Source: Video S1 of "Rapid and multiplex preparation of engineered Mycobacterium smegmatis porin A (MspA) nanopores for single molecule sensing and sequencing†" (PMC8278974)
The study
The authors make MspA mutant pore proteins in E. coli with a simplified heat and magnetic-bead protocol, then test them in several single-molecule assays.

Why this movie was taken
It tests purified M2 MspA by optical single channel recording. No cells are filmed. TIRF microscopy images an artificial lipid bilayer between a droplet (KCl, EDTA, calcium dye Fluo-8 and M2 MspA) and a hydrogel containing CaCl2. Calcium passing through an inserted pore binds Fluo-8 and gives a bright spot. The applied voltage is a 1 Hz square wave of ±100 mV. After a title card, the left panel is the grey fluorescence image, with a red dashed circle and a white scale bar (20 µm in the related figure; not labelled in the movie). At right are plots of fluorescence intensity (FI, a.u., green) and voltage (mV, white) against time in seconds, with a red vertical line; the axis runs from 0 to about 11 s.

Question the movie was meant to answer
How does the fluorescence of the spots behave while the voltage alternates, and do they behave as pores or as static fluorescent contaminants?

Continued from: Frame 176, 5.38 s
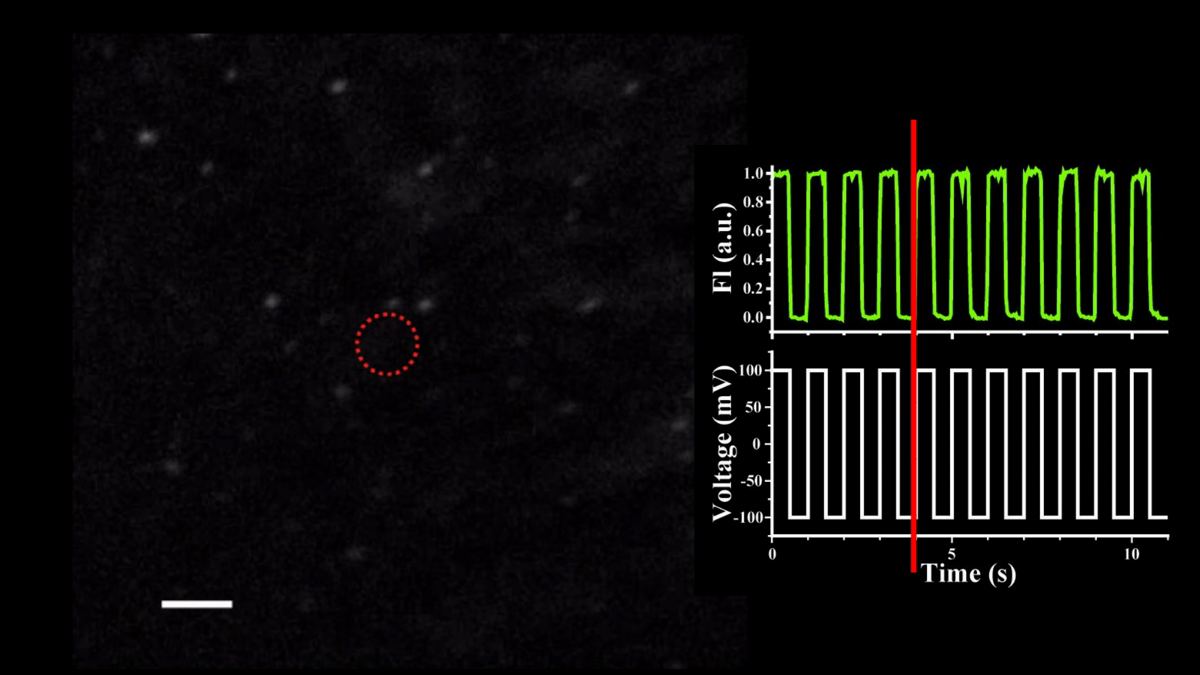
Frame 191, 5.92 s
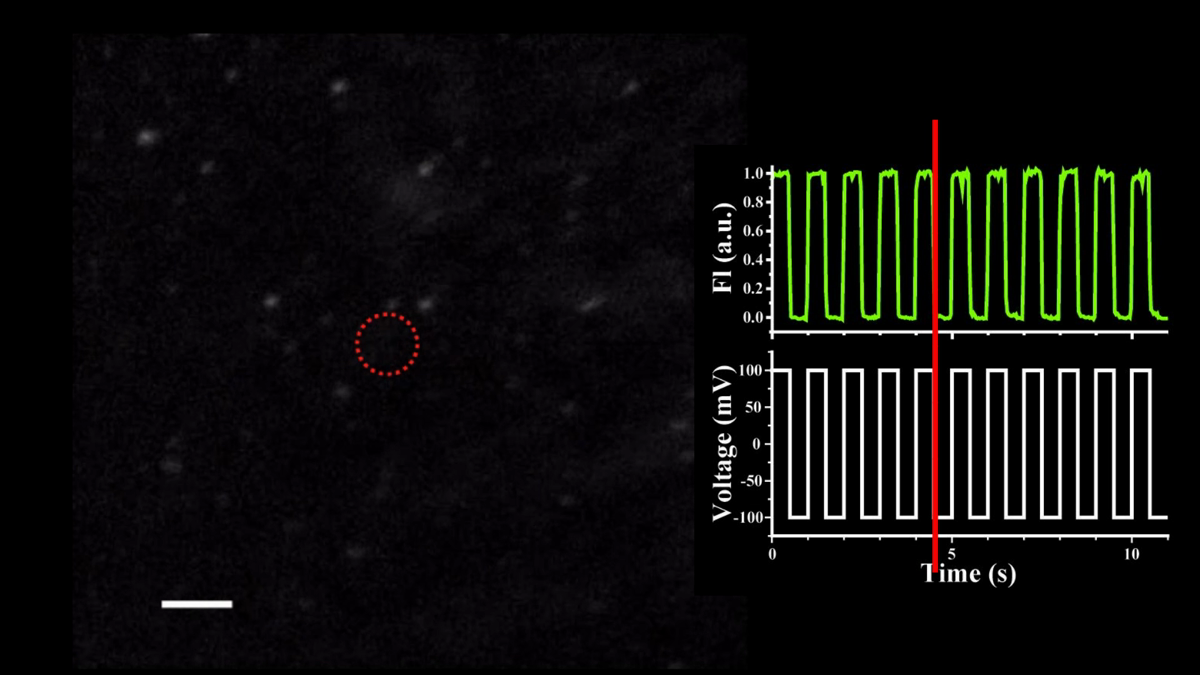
The M2 MspA sites complete a fifth round, admitting calcium together near the step to +100 mV and losing their glow together near the reversal, while the faint contaminants persist. Three sites also change on their own. The one above the circle dips for one frame, recovers, then loses nearly two-thirds of its glow before the reversal. The one to its left drops about 0.15 s after lighting, partly recovers for a frame and ends reduced by about 40%. The one near the right edge starts slightly low and reaches its plateau two frames later. The circled site holds steady. Partial loss of calcium flux is thus probably a property of individual pores, such as gating or transient block. One guess is that anionic dye or EDTA, driven into the positively charged lumen at this polarity, obstructs it.

Just after the switch, a very faint, broad glow remains, strongest at the lowest and right-edge sites, and is gone one frame later. Its breadth is consistent with calcium-bound Fluo-8 clearing, though row-by-row image readout could explain why the upper sites are already dark. Haze above the circle starts weaker than after the fourth round, as expected if it follows that pore's final flux.

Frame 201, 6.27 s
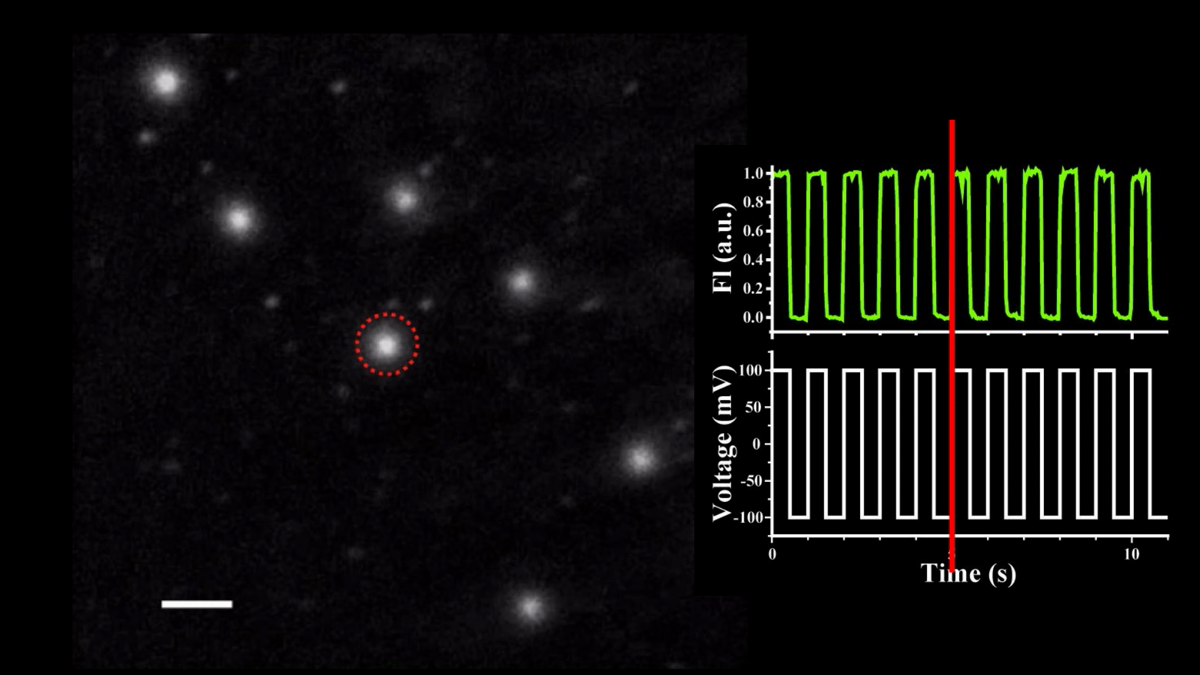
The M2 MspA sites pass no detectable calcium for the rest of the negative phase, then all seven resume together near the +100 mV step, within about 0.1 s and at their old places. This sixth onset again fits stable pores driven by the field, while the faint contaminants stay lit throughout.

The two sites that ended the last phase weakened now differ. The one to the left of the fluctuating site returns bright, so whatever reduced its calcium flux cleared during the dark phase. That would suit an anionic blocker driven back out at −100 mV, though spontaneous gating is equally possible. The fluctuating site above the circle returns dimmer than the circled site, so a low state may have carried over, but a single lit frame cannot exclude slow filling of its calcium cloud.

Its haze fades in place before the step, again favouring residual calcium-bound Fluo-8 over a fixed contaminant. The circled site's plotted dip, just after 5 s, is still to come.

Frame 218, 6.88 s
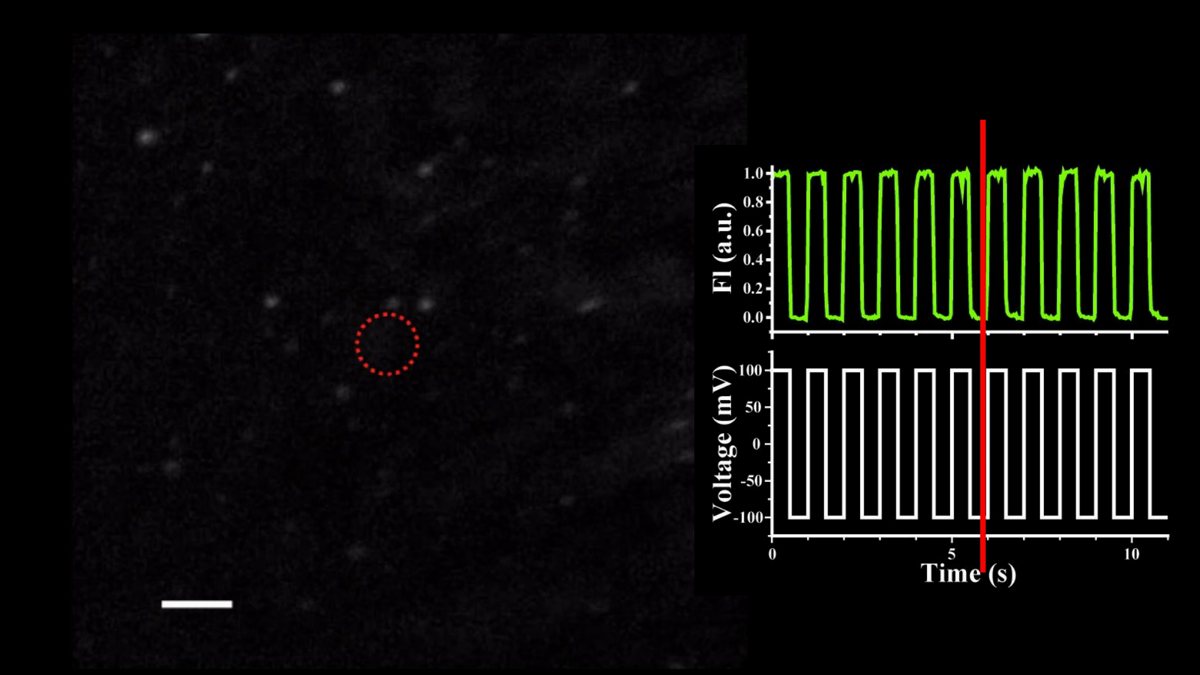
The M2 MspA sites end their sixth round of calcium entry together, and this time the shutdown is caught partway. All seven weaken at once near the step to −100 mV, leaving dim patches that are gone one frame later. These patches are slightly broader than the plateau glow, as expected if supply stops at each pore mouth while calcium-bound Fluo-8 is still spreading and losing calcium to EDTA. An exposure straddling the step could dim the sites but would not broaden them. The faint contaminants stay lit.

Just before that, the circled pore loses about a quarter of its glow in a single frame while the other six hold, so its calcium flux falls under steady positive voltage. This comes after the plotted dip near 5.3 s and, unlike that dip, is not seen to recover before the shutdown. Partial gating or block of this pore is likeliest. The site left of the fluctuating one and the right-edge site also flicker, each losing about a third of its glow for one frame.

The site above the circle regains some brightness late in the phase, compatible with partial recovery from a low state. Its weak haze then fades before the interval ends.

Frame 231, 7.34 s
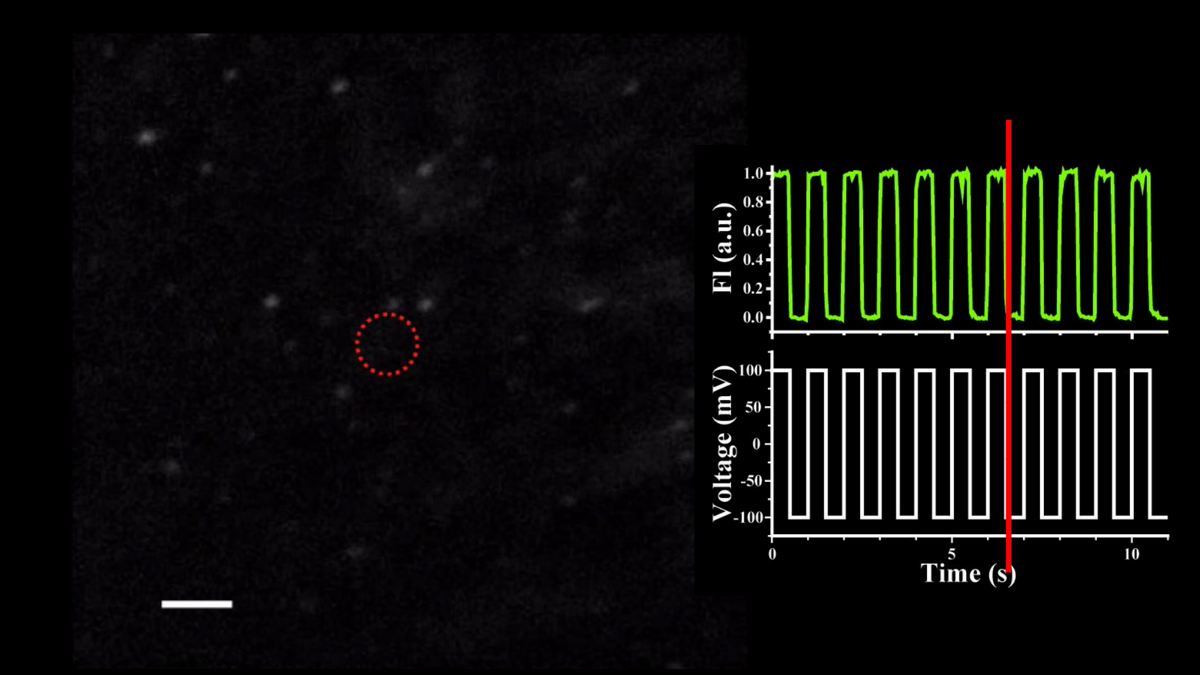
The M2 MspA sites complete a seventh round of calcium entry: all seven light together at the plotted step to +100 mV and are dark just after the reversal, while the faint contaminants stay lit. The old positions all respond, so the inserted pores still conduct.

The circled pore, however, now returns at only about three-quarters of its earlier brightness and holds that level throughout. Its sharp loss at the end of the sixth round therefore survived a whole negative phase. A step to a new steady level in one frame fits a lasting low-conductance state, a persistent block, or loss of one of several overlapping pores better than bleaching, which should be gradual and shared. The plotted trace still returns to its full plateau, so it cannot be reporting this site's absolute brightness.

The site above the circle also stays below its best level, dips for one frame midway and brightens a little near the end, and the lowest site wavers. Both look like individual pores changing flux under a steady field.

Broad, weak haze remains above the circle after shutdown, as in earlier rounds, consistent with lingering calcium-bound Fluo-8.

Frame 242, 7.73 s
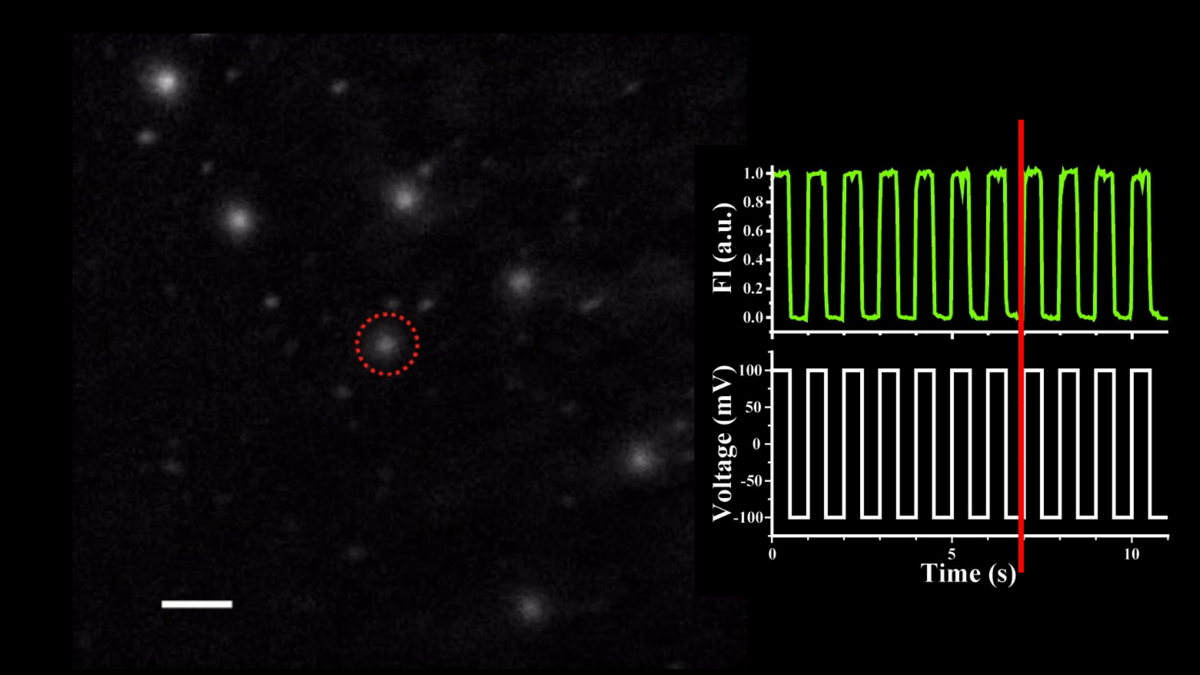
The M2 MspA sites pass no detectable calcium for the rest of the negative phase, then all seven resume together at their old places between one frame and the next, close to the plotted step to +100 mV. This eighth onset again fits inserted pores sharing one electrical drive, while the faint contaminants stay lit throughout.

The single lit frame catches the sites still rising, the upper ones ahead of the lower ones. The fluctuating site above the circle is already brighter than the circled one, so its calcium cloud forms about as quickly as its neighbours'. Its reduced levels in earlier rounds therefore probably reflect less flux rather than slow filling. The order from upper to lower sites may come from image rows being read at slightly different moments.

The circled site starts relatively dim, but one frame this close to the step cannot show whether its reduced level of the previous round persists. Haze above the circle fades well before onset, again suggesting clearing of calcium-bound Fluo-8.

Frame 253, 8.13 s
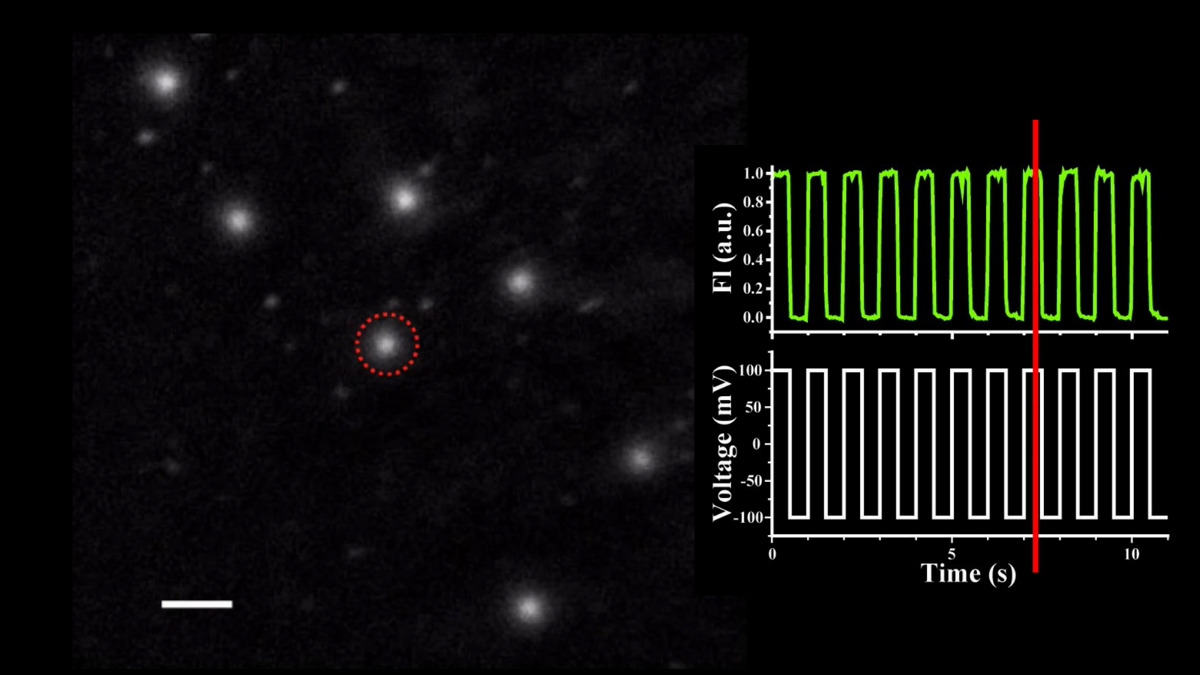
The M2 MspA sites keep admitting calcium under steady positive voltage, and individual pores again diverge from the shared drive. The circled site reaches a plateau by the next frame, so its dim start was an onset caught partway, but this plateau matches the reduced level of the seventh round: about a quarter of its original glow is still missing. The lowest site lights, weakens for a few frames and then becomes as bright as its neighbours, so it fluctuates rather than filling slowly.

The site near the right edge does the opposite: it lights fully, then loses more than a quarter of its glow about 0.15 s into the phase and stays reduced. The site to the left of the fluctuating one also weakens, more modestly, and the upper-left site flickers. Since illumination and voltage are common to all, local loss of flux through partial gating or transient block is the likeliest cause. The right-edge and left sites weakened in earlier rounds and later recovered, so bleaching or pore loss is less likely for them.

The fluctuating site above the circle holds fairly steady this time, though below its brightest early level.

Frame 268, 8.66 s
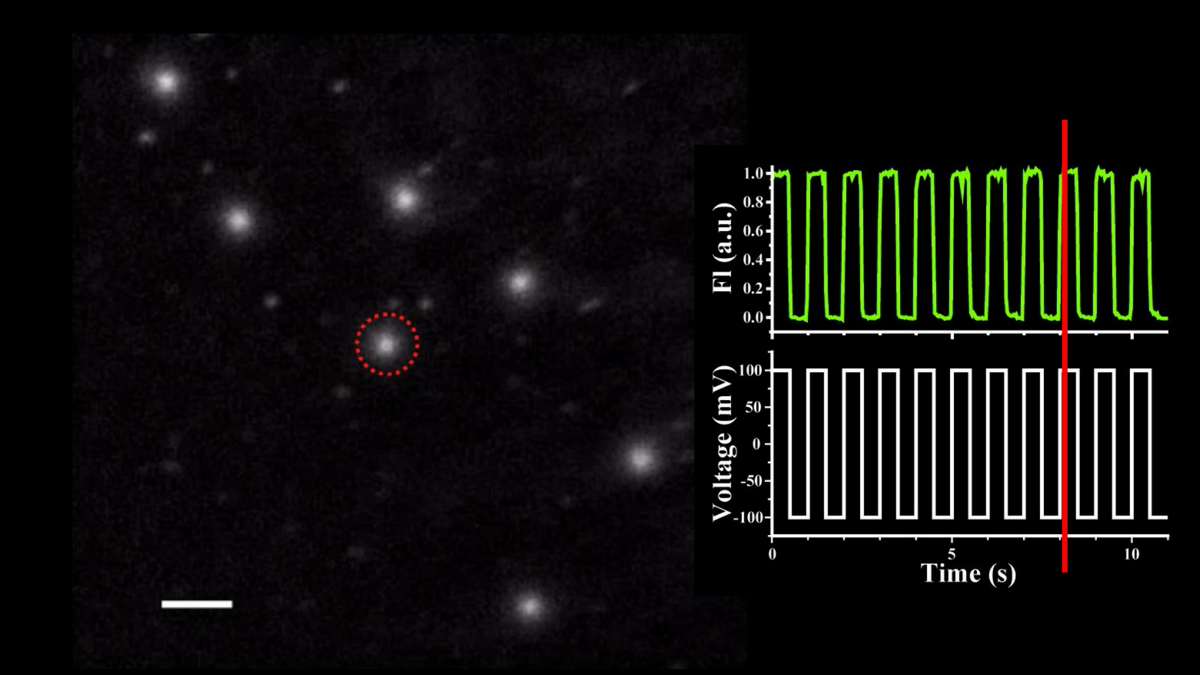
The M2 MspA sites end their eighth round of calcium entry together near the step to −100 mV, pass no detectable calcium through the negative phase, then all resume at their old places for a ninth round. The faint contaminants again ignore both steps.

This onset is caught partway: dim patches appear at the seven sites just after the plotted step and most reach near-full brightness in the next frame. The upper sites lead and the lowest lags. The same order appears at other partly caught onsets, and at partly caught shutdowns the upper sites also tend to fade first, so row-by-row image readout explains it better than slower calcium build-up at the lower pores. The rising patches are slightly narrower than the plateau glow, whereas the fading patches of the sixth shutdown were slightly broader. That pairing is what a cloud of calcium-bound Fluo-8 should do, building outward from the pore mouth and losing its centre first when supply stops.

The right-edge site, reduced before the reversal, returns bright. Its low-flux state was therefore reversible, as gating or a transient block would be, rather than pore loss. The circled site comes back at its reduced level, and the upper-left site weakens a little soon after lighting.

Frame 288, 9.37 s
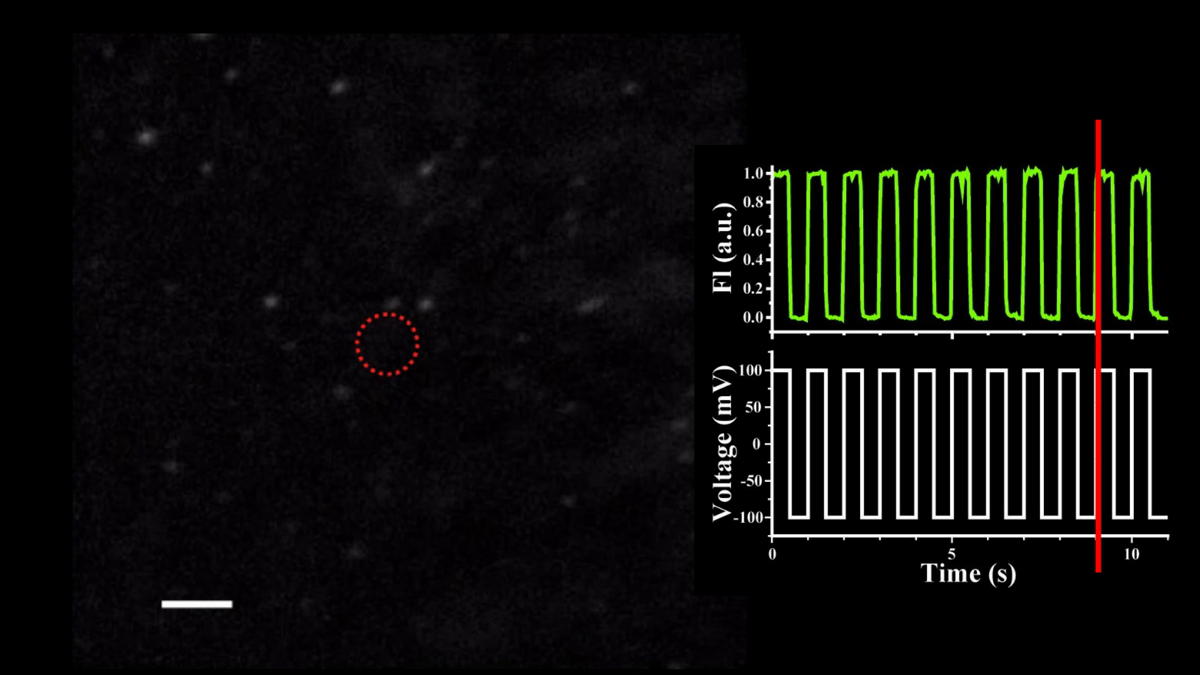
The M2 MspA sites finish their ninth round of calcium entry together, then pass no clearly detectable calcium through the negative phase. The faint contaminants persist, but they are dimmer than when the membrane first appeared, as slow bleaching of stuck fluorophores would make them.

Before this shutdown the lowest site loses nearly a third of its glow while the upper-left site regains its full brightness and the circled site holds its reduced level. The right-edge site also weakens a little. Opposite changes under one field and illumination point to local changes in calcium flux through partial gating or transient block. The lowest site's late appearance at this round's onset need not be part of that, since readout order would delay it in any case.

The sites are still dark although the plot has just passed the next +100 mV step. Because earlier offsets varied in direction, this probably reflects imprecise alignment rather than failed reopening. Haze above the circle decays through the dark phase, and a trace at its end cannot be assigned to residual dye or new calcium entry.

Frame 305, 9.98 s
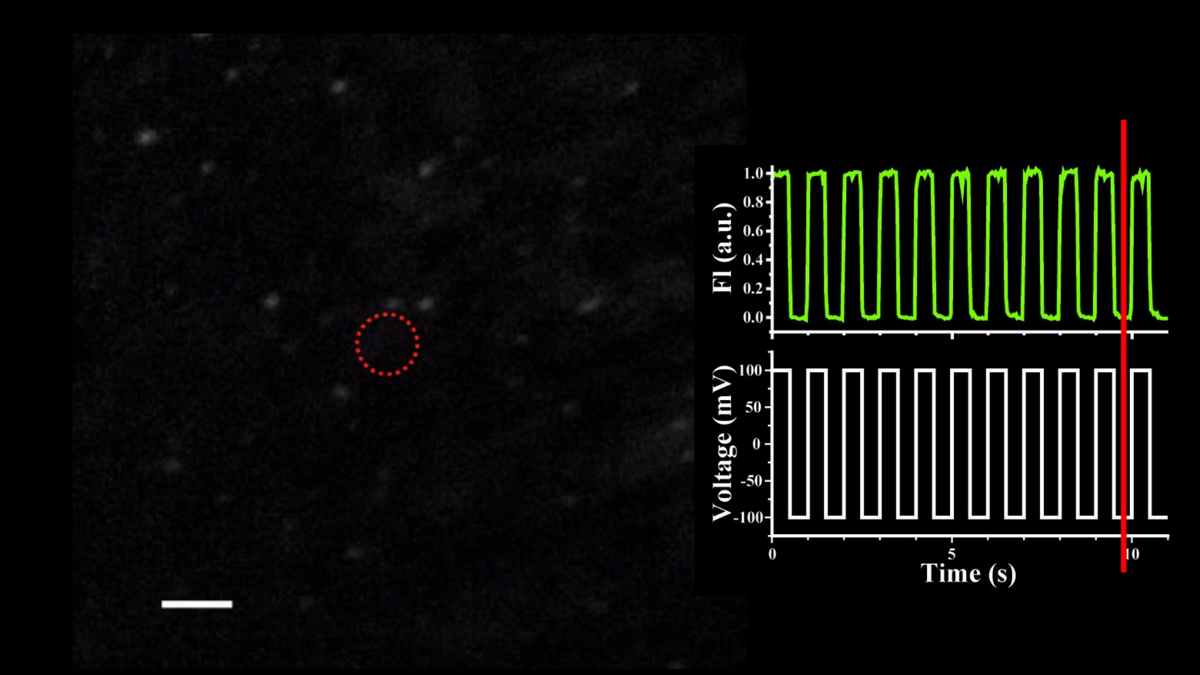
The M2 MspA sites complete a tenth round: all seven resume calcium entry one frame after the interval opens, slightly behind the plotted +100 mV step, and are dark just after its reversal, while the faint contaminants persist. The darkness at the end of the previous interval was therefore not failed reopening.

The site to the upper right of the circle varies alone again. It lights fully, flickers about 0.2 s later, then loses about a fifth of its glow and stays reduced, while the circled site, still at its lower level, and the upper-left site hold nearly steady under the same voltage and illumination. The fluctuating site above the circle climbs slowly through the phase, then loses about 40% of its glow in the last two lit frames. Partial gating or a transient block remains the likeliest cause for both. The lowest site, which weakened before the last reversal, stays dimmer than most, so a reduced-flux state may have carried over.

Faint haze above the circle follows the shutdown and fades slowly. It is weak, as after other rounds that this pore ended in a reduced state, consistent with clearing calcium-bound Fluo-8.

